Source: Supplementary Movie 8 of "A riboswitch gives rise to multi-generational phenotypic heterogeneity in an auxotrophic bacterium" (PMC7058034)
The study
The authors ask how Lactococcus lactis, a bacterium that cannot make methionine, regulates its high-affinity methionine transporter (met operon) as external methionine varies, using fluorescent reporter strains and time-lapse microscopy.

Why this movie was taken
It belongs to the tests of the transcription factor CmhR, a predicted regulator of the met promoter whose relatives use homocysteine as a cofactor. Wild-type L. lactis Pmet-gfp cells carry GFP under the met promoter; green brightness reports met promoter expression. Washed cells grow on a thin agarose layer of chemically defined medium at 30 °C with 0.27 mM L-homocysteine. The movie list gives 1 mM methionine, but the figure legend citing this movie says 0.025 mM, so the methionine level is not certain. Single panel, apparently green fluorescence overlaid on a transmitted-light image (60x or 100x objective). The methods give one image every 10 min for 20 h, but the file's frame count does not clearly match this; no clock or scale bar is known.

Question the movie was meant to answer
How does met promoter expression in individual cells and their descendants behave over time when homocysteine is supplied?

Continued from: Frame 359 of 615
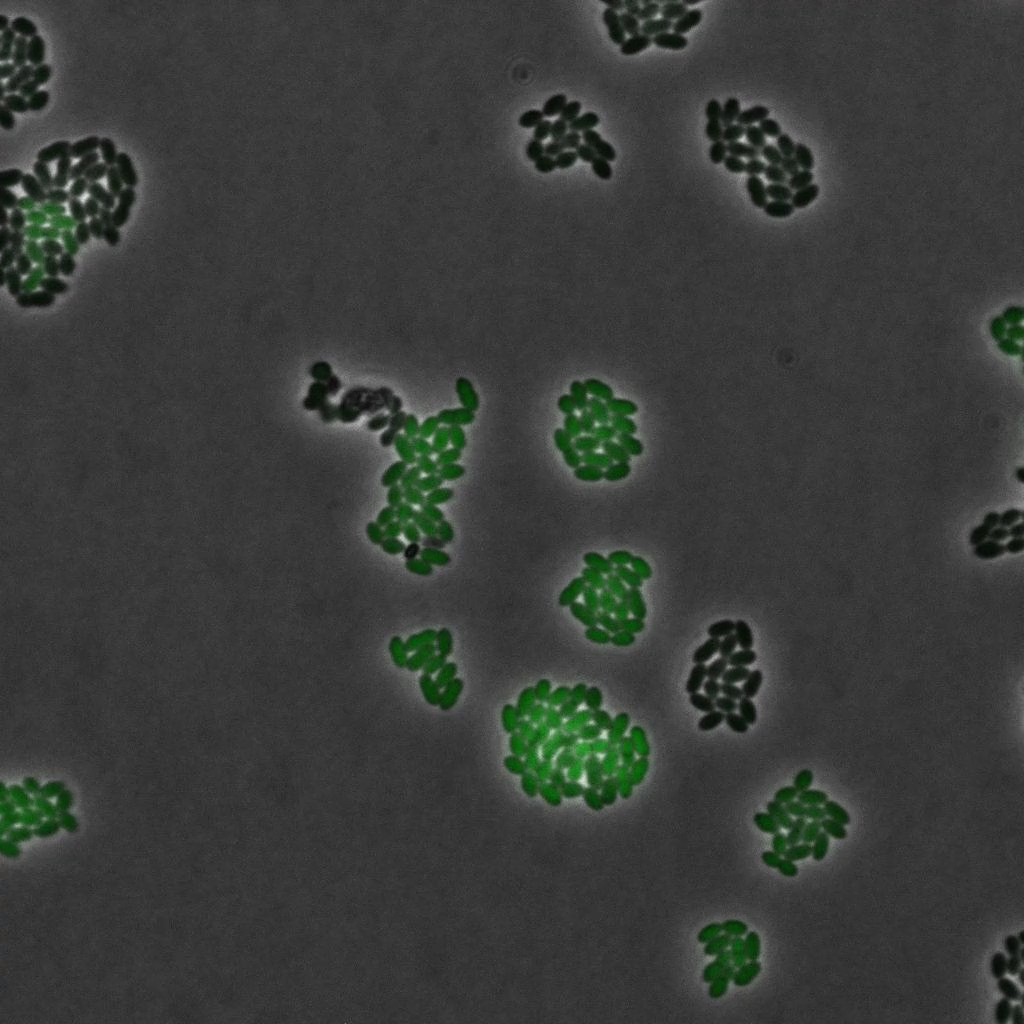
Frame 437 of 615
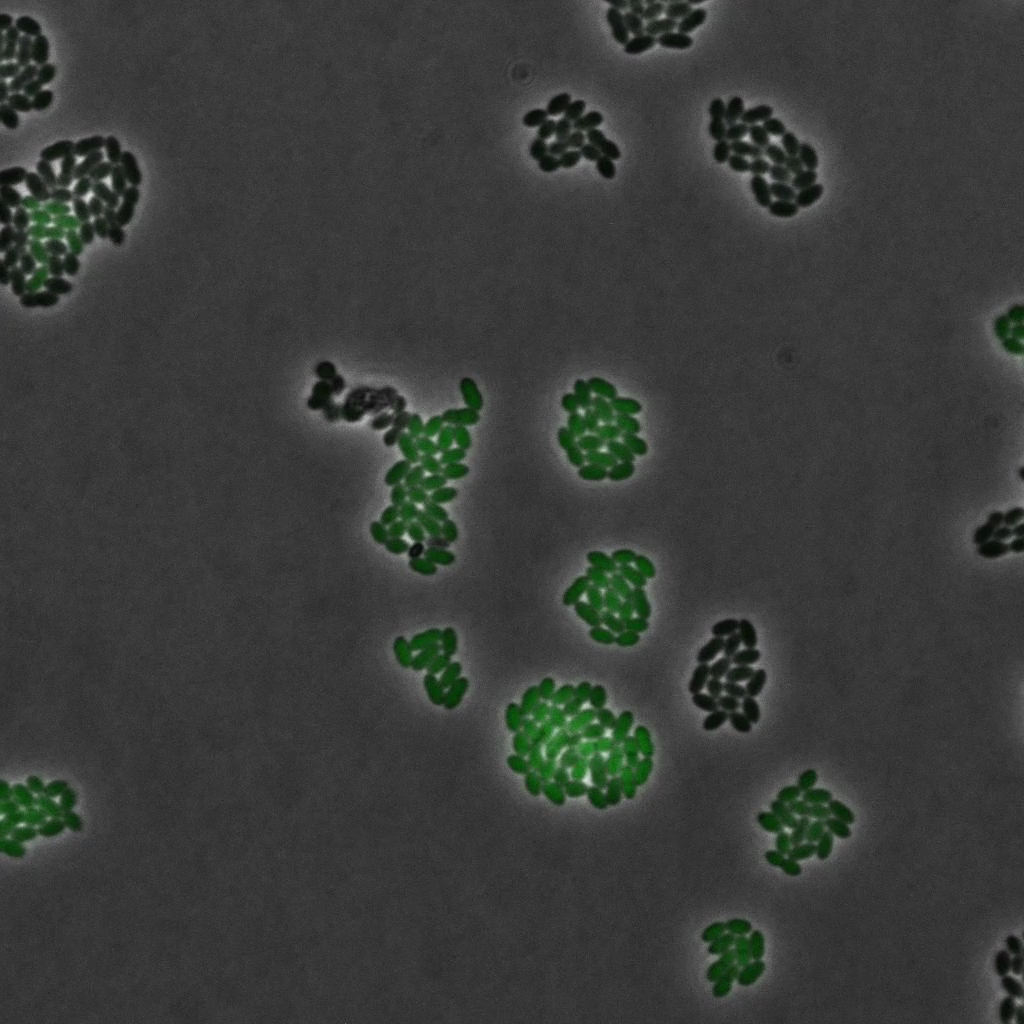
The cells remain arrested, and their leftover GFP fades slightly further with no sign of renewed *met* promoter activity. No colony gains cells or expands, and the brightness ranking from the large two-intensity colony down to the smallest chain is intact. Large colonies and the small chain fade alike. That slightly favours photobleaching of an old GFP pool over acid made locally by each colony, although acid spreading through the thin agarose could also affect all of them together.

No dark lineage switches on, including the cells packed around the bright ones in the mixed cluster. This adds little about homocysteine, because arrested cells may be unable to make new GFP even if CmhR were activated.

The emptied ghost and the small condensed body both persist unchanged, and no further bright cell abruptly loses its GFP. Most arrested cells therefore still retain their cytoplasm, though this does not prove they are alive.

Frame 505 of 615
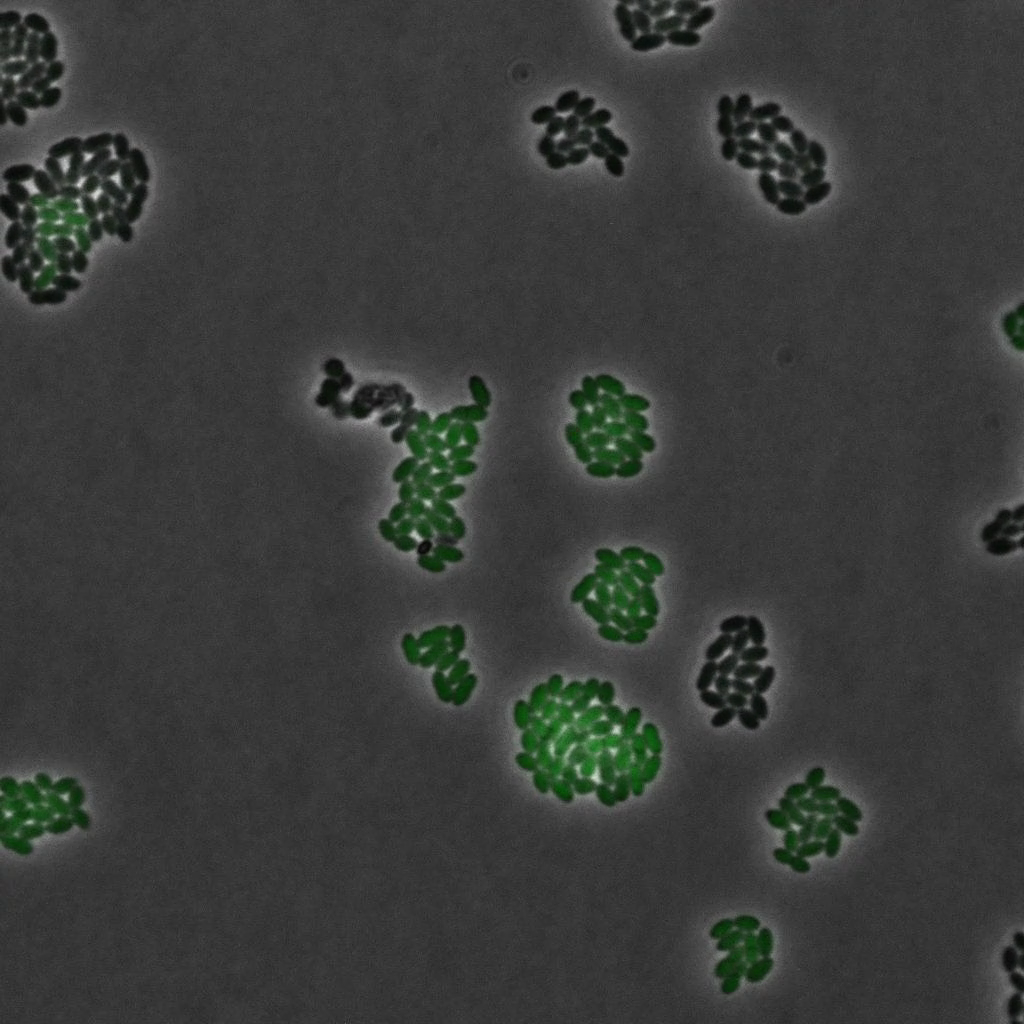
The cells remain arrested, and what is left of their GFP declines only slightly, by roughly 10%, with no sign that the *met* promoter has restarted. No cell divides and no colony changes its packing; the whole field shifts together, so this is stage drift rather than movement. The fractional loss per image is about the same as in the previous stretch but several-fold smaller than just after growth stopped. A single constant bleaching rate would not slow down like that, so two processes are likely: a fast one tied to growth arrest that has finished, probably acid quenching, and a slow residual loss that fits bleaching of an unreplenished pool. A trickle of new synthesis cannot be excluded.

Bright and dark lineages stay apart even where they touch in the mixed cluster, but this is now mostly a record of the expression states inherited during growth. It says nothing new about homocysteine or CmhR.

The ghost and the condensed body persist without dispersing, so their remains, probably held by the cell wall, are not being broken down quickly. Neither death has spread to adjoining cells, which keep their GFP.

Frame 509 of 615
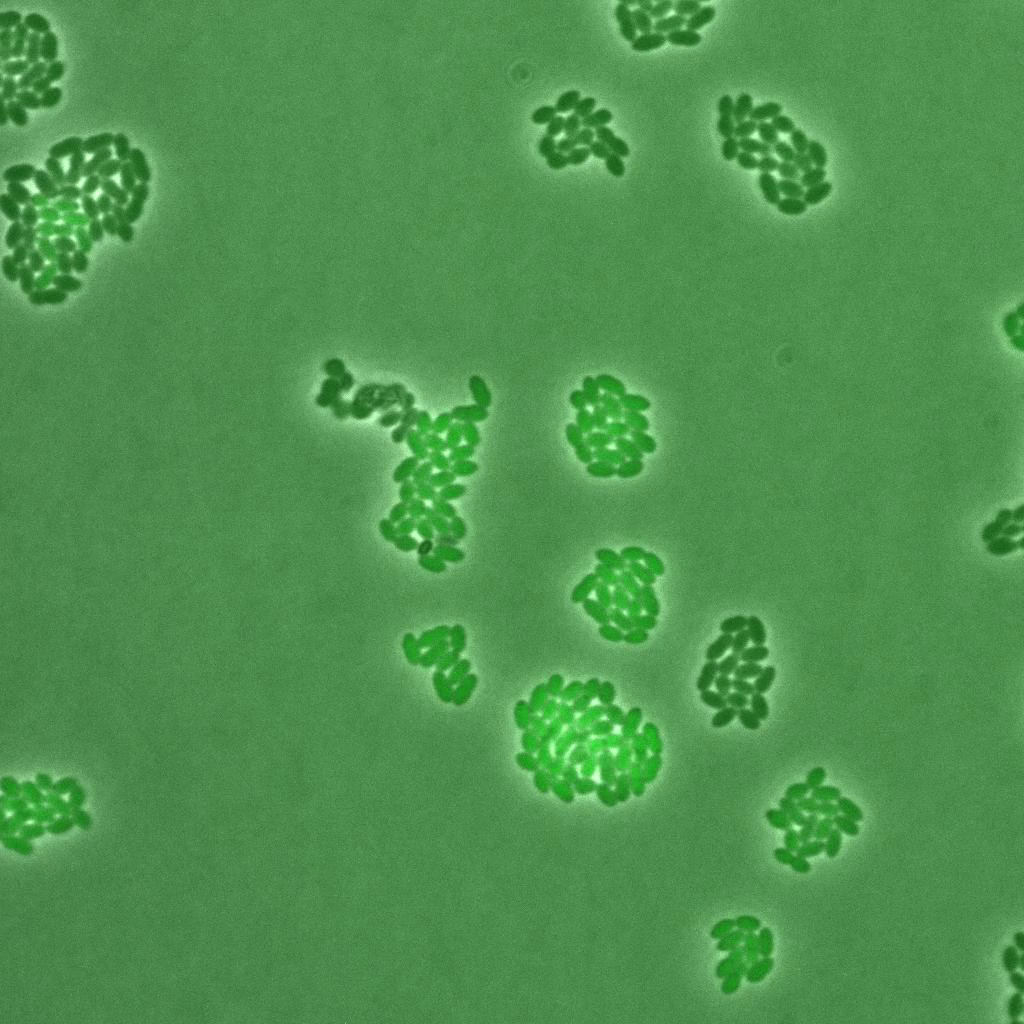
The cells remain arrested and have not switched the *met* promoter back on. The sudden rise in signal affects cell-free agarose, dark lineages, the emptied ghost and the condensed dead body together. The transmitted-light layer brightens too, by the same amount in cells and agarose, so extra light has been added over the whole field, probably stray light reaching the camera, rather than new GFP or a longer exposure, which would multiply the signal. Synthesis would have to build up inside living cells. GFP leaking out is also unlikely, because the agarose brightens almost evenly, even far from any colony, while no bright cell empties.

Beneath this offset, the biology looks the same. The difference between bright and dark lineages is essentially unchanged, the large two-intensity colony is still the brightest, and no cell divides or shifts within its colony. Dark lineages therefore have not responded late to homocysteine, and absolute brightness here cannot be compared with earlier frames; only differences between cells remain informative about Pmet.

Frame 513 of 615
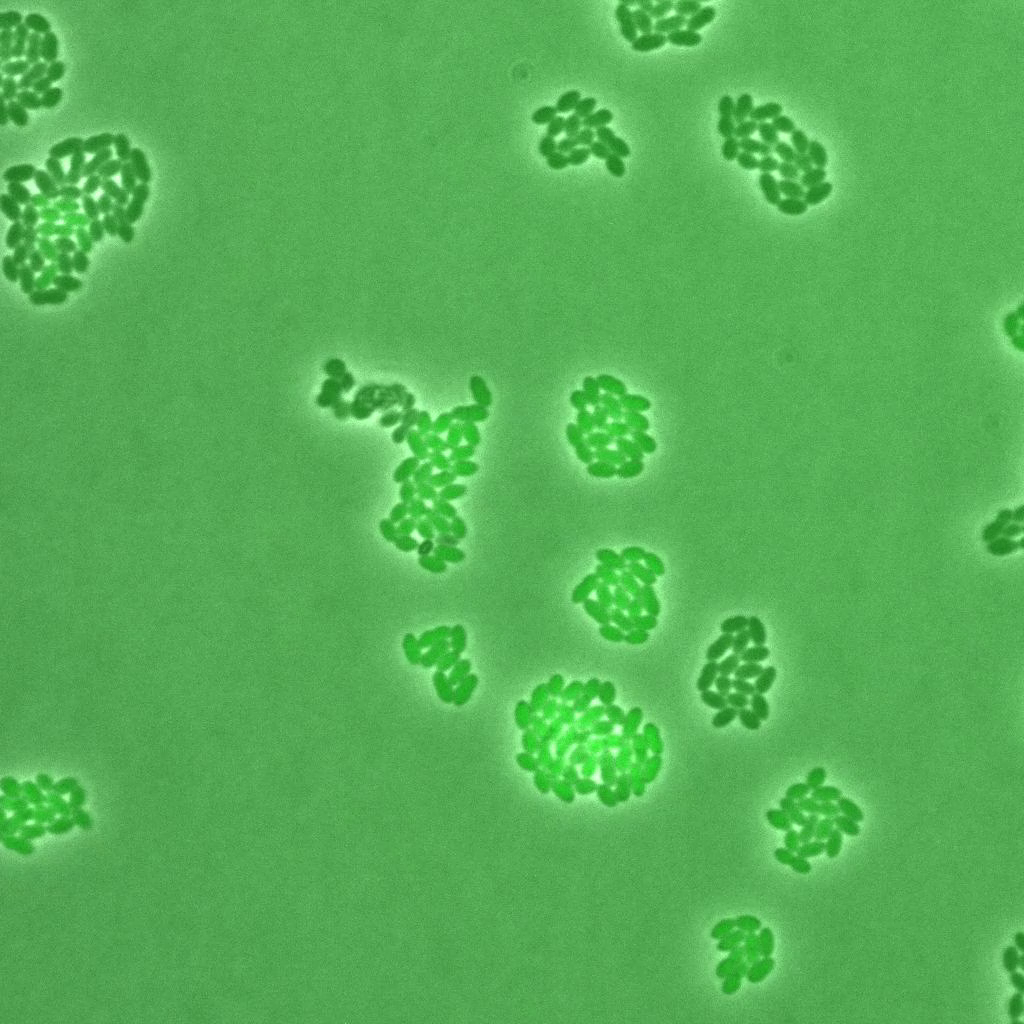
The cells remain arrested, and nothing suggests that they have resumed *met* expression. The signal climbs again, but cell-free agarose far from any colony gains at least as much as the bright cells. Dark lineages and the degenerate malformed cell are lifted too, so the source lies outside the cells. Because the rise continues rather than happening in one step, increasing stray light or a drifting background level now seems likelier than a single exposure change.

The differences between cells are the useful evidence, and they persist: bright descendants still stand out from the dark cells packed around them in the mixed cluster, and the dark microcolonies stay well below the bright ones. No cell divides, empties or changes neighbours. The inherited GFP pattern is therefore intact, but this interval gives no new test of homocysteine or CmhR, and a small change in GFP could be hidden beneath the added background.

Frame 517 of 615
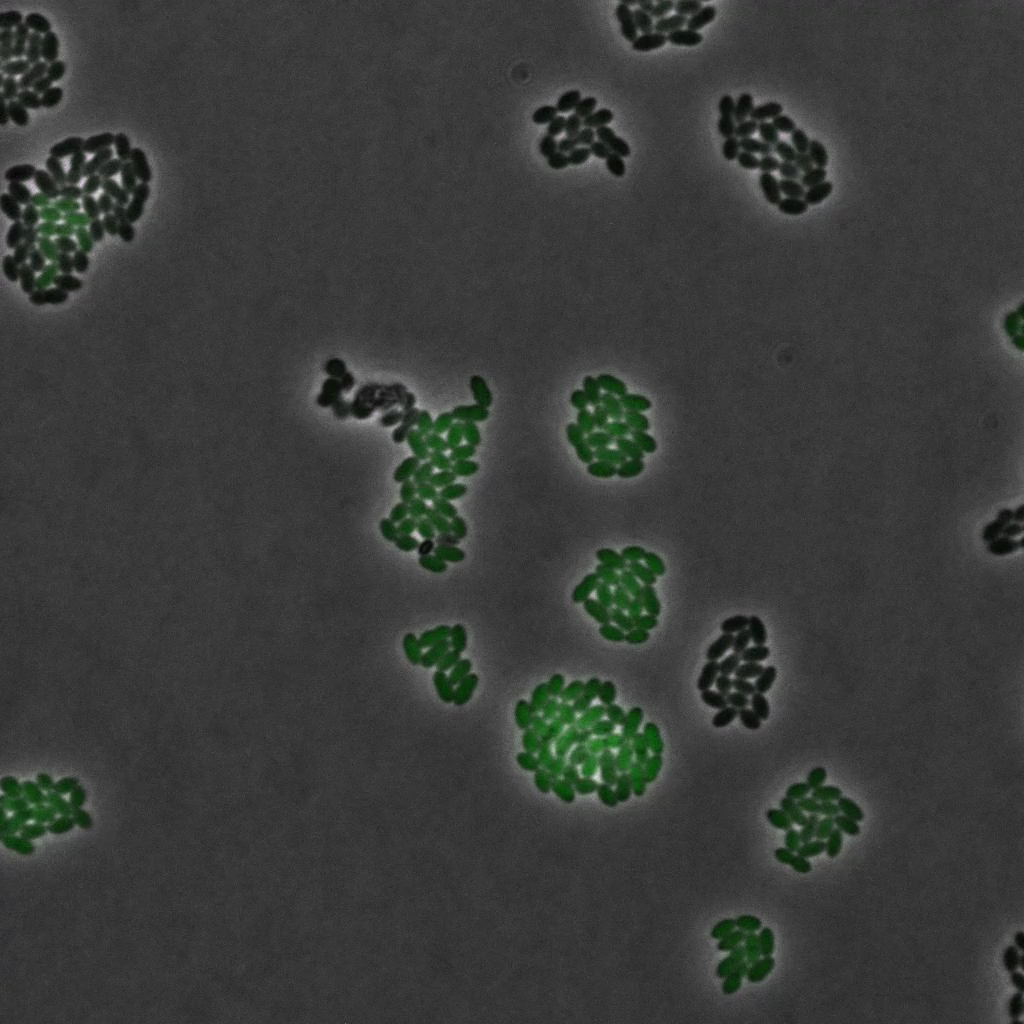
The cells remain arrested with their inherited GFP pattern intact, and the *met* promoter did not restart during the brief brightening. The added signal vanishes from agarose, dark lineages and dead bodies together, while GFP remains inside the bright cells. GFP is too stable for cells to make it and clear it again so quickly, and leakage would have left the bright cells empty. This confirms a field-wide source such as stray light, and the steady upward drift I suggested last time now looks more like a passing disturbance.

With that offset gone, I see no late activation hidden beneath it: dark lineages are dark again, including those packed around bright cells in the mixed cluster, and the large two-intensity colony is still the brightest. The ghost and the condensed body also lack GFP again, and no further cell has emptied or divided. Because growth stopped long ago, this persistence reflects retained GFP and does not test CmhR or homocysteine further.

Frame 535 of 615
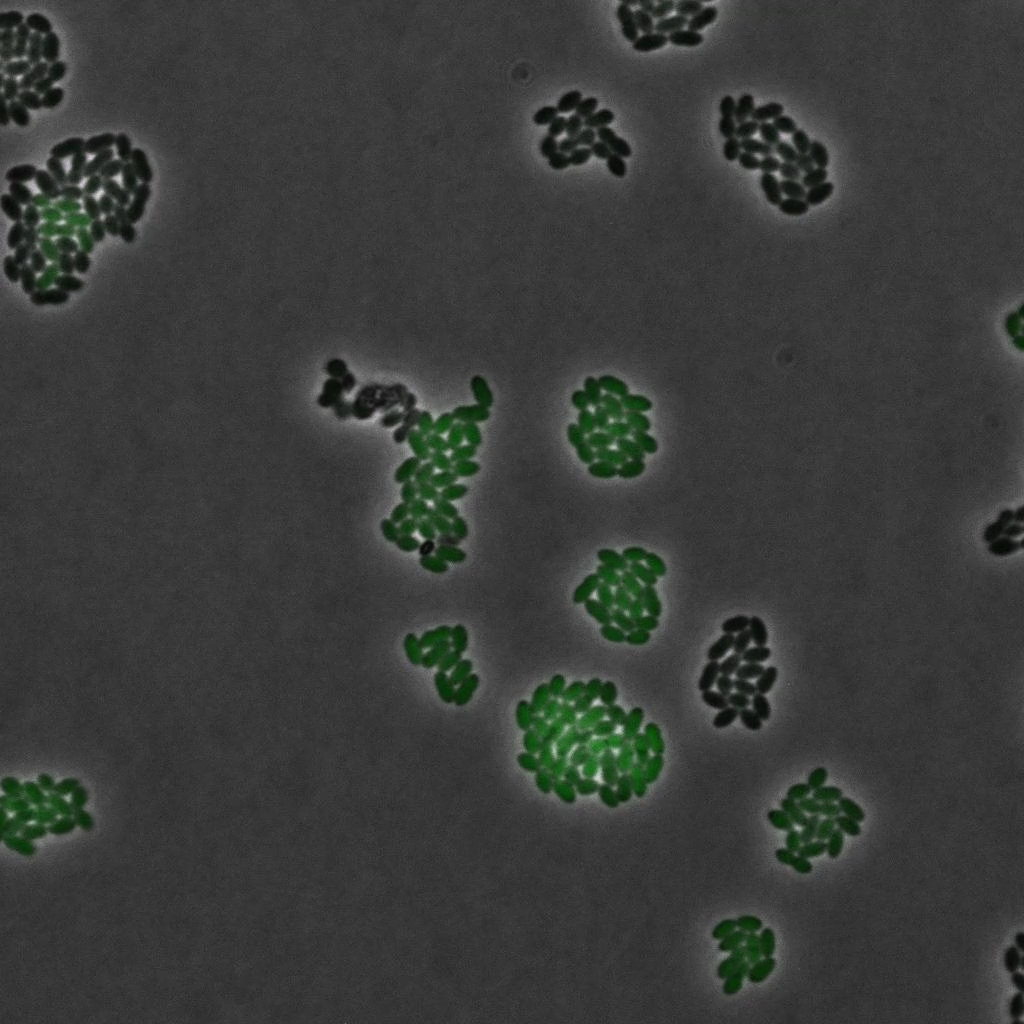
The cells remain arrested, and neither expression state changes: no cell divides, empties or lights up, and the GFP left in the bright lineages holds almost steady. The background also stays low, so the earlier field-wide brightening left no lasting mark on the cells. Had it reflected a burst of Pmet activity, stable GFP should have left the bright colonies brighter, or some dark cells visibly lit.

The near-constant signal fits a leftover GFP pool that is now lost very slowly. A little synthesis balancing that loss cannot be excluded, but nothing here requires it. The bright cells in the mixed cluster still sit among dark neighbours, preserving the pattern inherited during growth, and the ghost and condensed body persist without further deaths beside them. Arrested cells still offer no new test of whether homocysteine acts through CmhR.

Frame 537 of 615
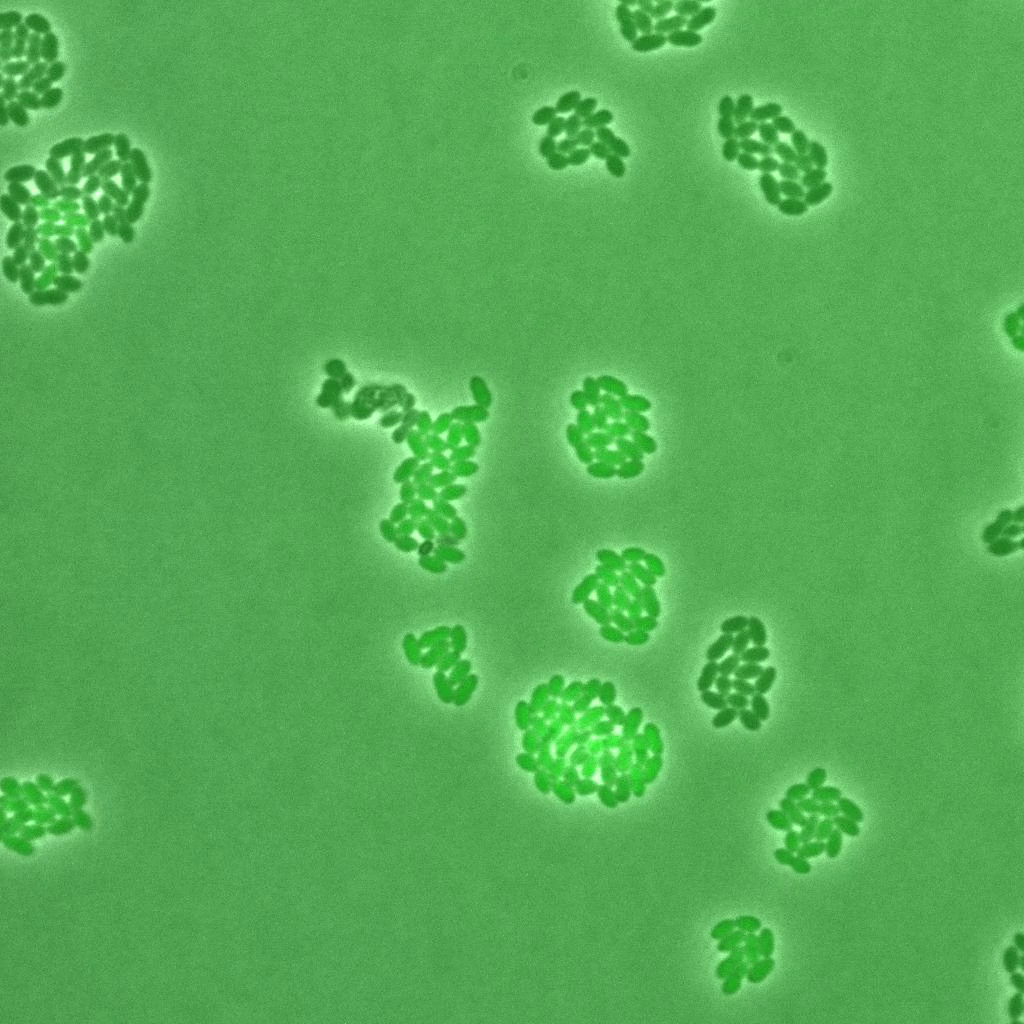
The cells remain arrested, and the *met* promoter has not visibly restarted. The new jump in signal is again shared by cell-free agarose, dark lineages, the ghost and the condensed dead body, so it does not report GFP synthesis. It appears between one acquired image and the next; that gap, perhaps 10 minutes, is not too short for some GFP to mature, so the telling evidence is where the signal lies, in empty agarose and dead bodies and in the transmitted-light layer as well. Because this brightening has now happened twice, the single passing disturbance I proposed earlier is better read as a recurring one, such as intermittent stray light.

The contrast between lineages survives beneath it: bright descendants still stand out from the dark cells around them in the mixed cluster, and the large two-intensity colony is still the brightest. No cell divides, empties or converts. The inherited GFP pattern therefore persists, but a small change in expression could be hidden, and arrested cells still provide no new test of homocysteine or CmhR.

